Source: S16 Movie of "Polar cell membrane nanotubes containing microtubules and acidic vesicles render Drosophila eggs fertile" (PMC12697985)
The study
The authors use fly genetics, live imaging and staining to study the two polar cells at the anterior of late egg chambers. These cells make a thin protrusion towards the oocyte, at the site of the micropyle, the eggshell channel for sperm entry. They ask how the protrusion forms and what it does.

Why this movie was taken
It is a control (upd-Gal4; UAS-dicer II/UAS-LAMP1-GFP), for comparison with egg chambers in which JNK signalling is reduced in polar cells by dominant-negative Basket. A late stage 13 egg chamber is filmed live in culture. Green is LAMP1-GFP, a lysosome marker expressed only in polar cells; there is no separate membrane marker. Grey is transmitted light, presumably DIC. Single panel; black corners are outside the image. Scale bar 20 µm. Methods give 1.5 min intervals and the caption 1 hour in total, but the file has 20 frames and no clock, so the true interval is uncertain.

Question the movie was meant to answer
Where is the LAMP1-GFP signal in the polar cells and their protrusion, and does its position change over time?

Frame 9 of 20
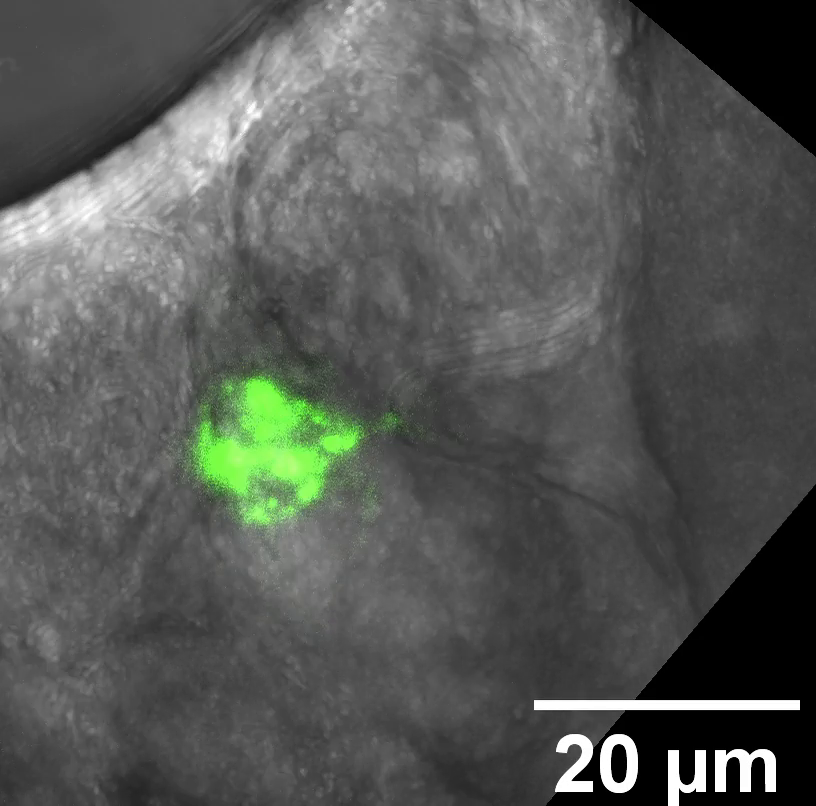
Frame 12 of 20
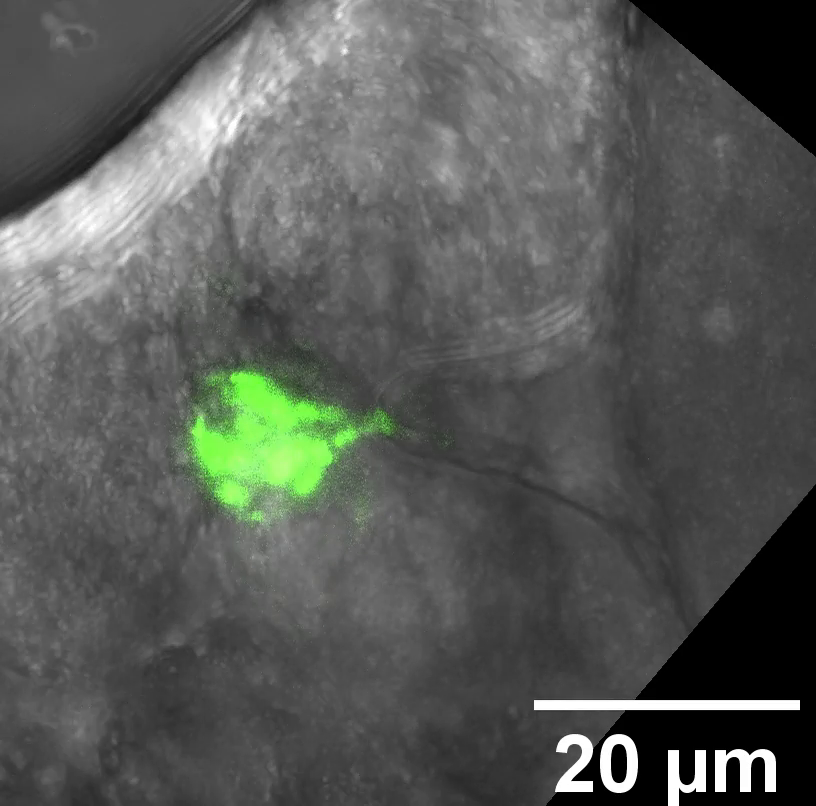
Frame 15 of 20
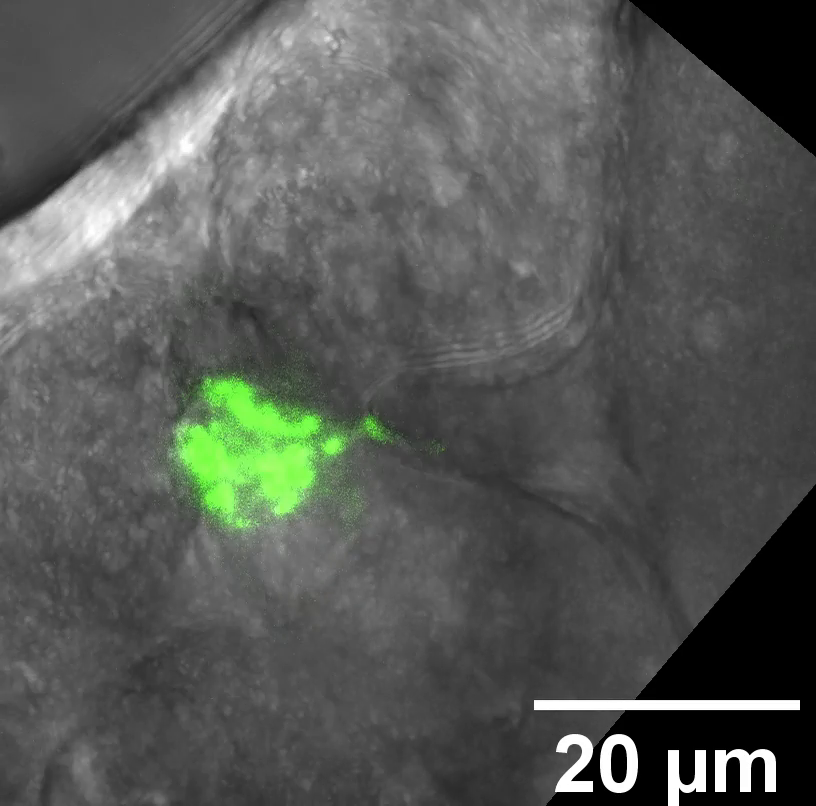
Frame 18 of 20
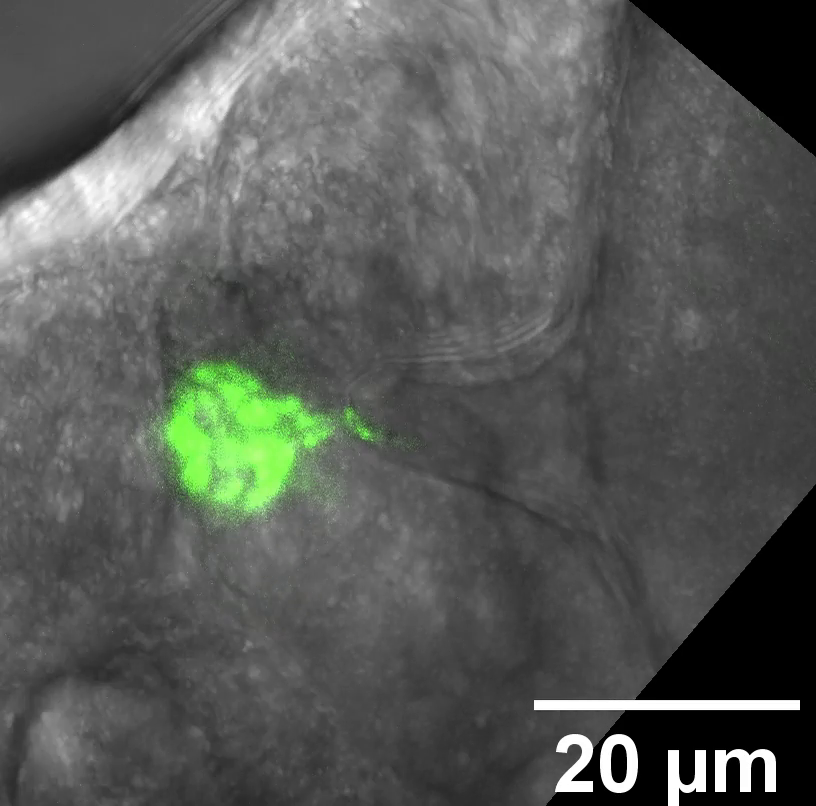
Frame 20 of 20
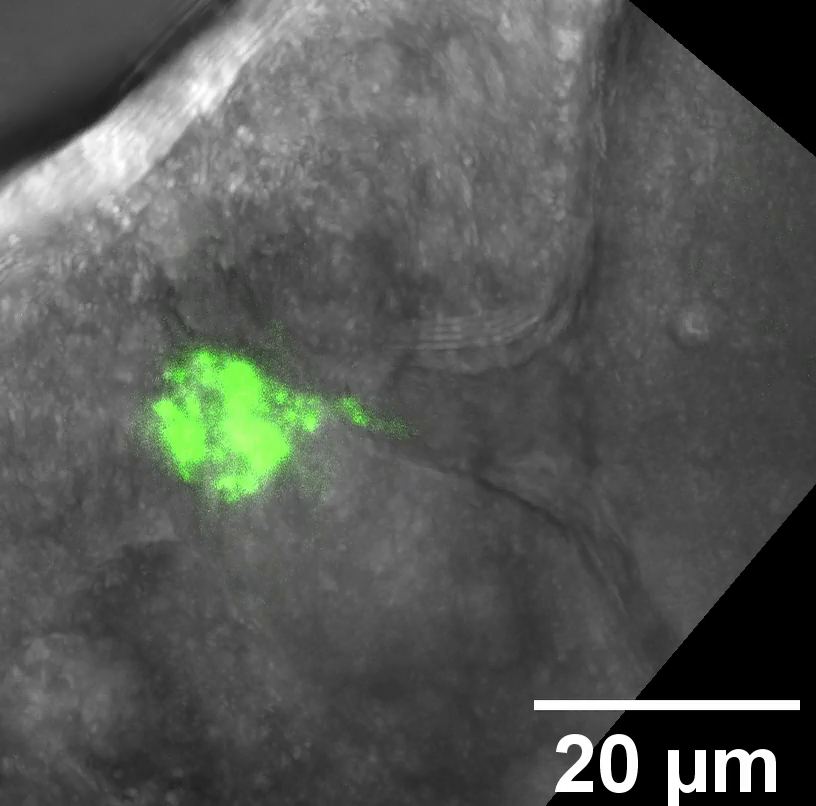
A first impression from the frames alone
Lysosomal membrane fills the protrusion in an outward sequence during the stage when the process might be expected to be cleared. Seen: until frame 9 the LAMP1-GFP at the neck is a weak spot that comes and goes. It then strengthens (frames 9-12), becomes joined to the cell bodies (frames 12-14), persists as a streak after the join breaks (frame 15), and a tail builds up beyond it (frames 15-20). Inference: polar cells may load lysosomes into the process from the base outward, in bouts, perhaps preparing local degradation. An ordered base-to-outer sequence is harder to get from random focal flicker, but a process tilting progressively into the focal plane could mimic it, and shell detail does sharpen late. Loss of volume in the process would also concentrate existing lysosomes without any transport.

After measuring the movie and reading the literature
Lysosome marker brightens in egg-channel protrusion, without extending
In one fly egg chamber the lysosome marker in the polar cell protrusion brightens first at its neck and later a few micrometres further out, but faint marker already lay along the whole visible length in the first frame, and sample tilt or ordinary lysosome movement could explain the change.

Not testable here: no z-stack, no membrane marker in this chamber, no photoconversion. The cause of the brightening is therefore open, and 0 of 2 independent control chambers repeat the sequence.

Polar cells send a thin process into the developing micropyle, and the source paper argues that lysosomes travel along it to help open the vitelline layer. The first reader saw lysosome marker fill the process from neck outward over frames 9-20.

S17 proved to be the GFP channel of the same recording and gave a clean measurement. The order of brightening is real in the pixels of this one chamber: neck at frame 10, then 0.8-2.3 µm beyond at frame 14-17, then 2.3-4.5 µm at frame 18-19, whichever of three anchors is used. Three parts of the description fail. Faint marker lay beyond the neck from frame 1, and its outer end did not advance materially. The link to the cell bodies never broke. The spot before frame 9 hardly came and went. The stills had hidden dim signal.

Could the sample have tilted? The neck shifted about 1.1 µm against the DIC-tracked shell in frames 5-8, just before the rise. But DIC contrast gave no decisive focus trend, puncta separate in frames 17-19, and an apparent dimming of the outermost zone vanished when I anchored to the shell. Tilt is thus plausible, not shown. I favour a mixture of focal change and short-range lysosome movement (0.65) over a progressive loading front (0.3).

Other chambers differ. In S14, with a membrane marker, LAMP1 relative to membrane rises near the base (0.58 to 0.85) but falls further out (0.48 to 0.20; 0.27 to 0.11). Lysosome membrane concentrates locally there without filling outward. In S12 the process is labelled to its tip from the start, with the ratio rising distally and falling at 30-40 px; this partly favours transport but cannot show a front. In the single dominant-negative Basket chamber (S18 and S19 are one recording) the process is visibly labelled at first and fades, so it is not a clean absence.

The paper already uses this chamber (Fig 9F-J) to claim movement through the nanotube, mentions back-and-forth vesicles, and tests local degradation genetically. I found no plot of order along the process. The interpretation is essentially the paper's; what is left as new is a timing order in one chamber, with weak support for a neck depot.

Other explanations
1. Real base-to-outer loading by lysosome transport, about 0.3. For: order 10, 14-17, 18-19 under all anchors; authors claim directed movement in this movie; S12 GFP/RFP rises at 20-30 px (0.60 to 0.86) and 0-10 px from the tip (0.67 to 0.97). Against: outer end fixed, signal present beyond the neck from frame 1; S14 falls distally; S12 falls at 30-40 px (0.71 to 0.60) and is labelled to the tip from frame 1, so it cannot show a front.
2. Change of focal plane or tilt alone, about 0.3 (included in the 0.65). For: shift before the rise; the bskDN process fades as the cells move, which shows that slow drift-like changes occur in these preparations but not their cause. Against: no decisive DIC focus trend. The Methods passages read mention no z-projection for these live movies.
3. Loss of process volume concentrating existing lysosomes, under 0.1 alone. S14 RFP also rises where GFP rises (49.6 to 76.6 at 40-50 px) but GFP rises more (28.0 to 67.5). Untestable in S16.
4. Bleaching, saturation of the tail, duplicate or spliced frames: rejected.

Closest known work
PMC12697985 (source; opened, passages and figures): same chamber, same claim that lysosomes move out along the protrusion to clear the vitelline membrane. Left as new: only the measured order of brightening, in one chamber.
PMC6787037 (opened by passages): lysosomes carried through macrophage tunnelling nanotubes; cell-to-cell transfer in culture, no eggshell opening.
PMC6613820 (abstract only): stretch follicle cells in the same ovary use lysosomal machinery for extracellular acidification; different cells, no protrusion.
PMC9718525 (abstract only): LAMP1 organelles move both ways in mouse axons.
Six searches of openly licensed papers only.

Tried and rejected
S16 green minus blue, replaced by S17, the same recording without DIC. DIC sharpness: no trend in shell contrast, late rise in Laplacian (0.63-0.84 to 0.85-0.99), inconclusive. Haze above the bodies: no steady trend. A second strand below the cells brightens and falls (about 4-5 to 11 to 4.7), but its box may include body edge, so I do not count it as evidence. My first claim that the outer third dims while the neck brightens did not survive the DIC anchor and is withdrawn. Punctum tracking: too few, merging again at frame 20. S12 frame 21 has a tip-segmentation failure. No amplitude comparison between genotypes, because display gain may differ.

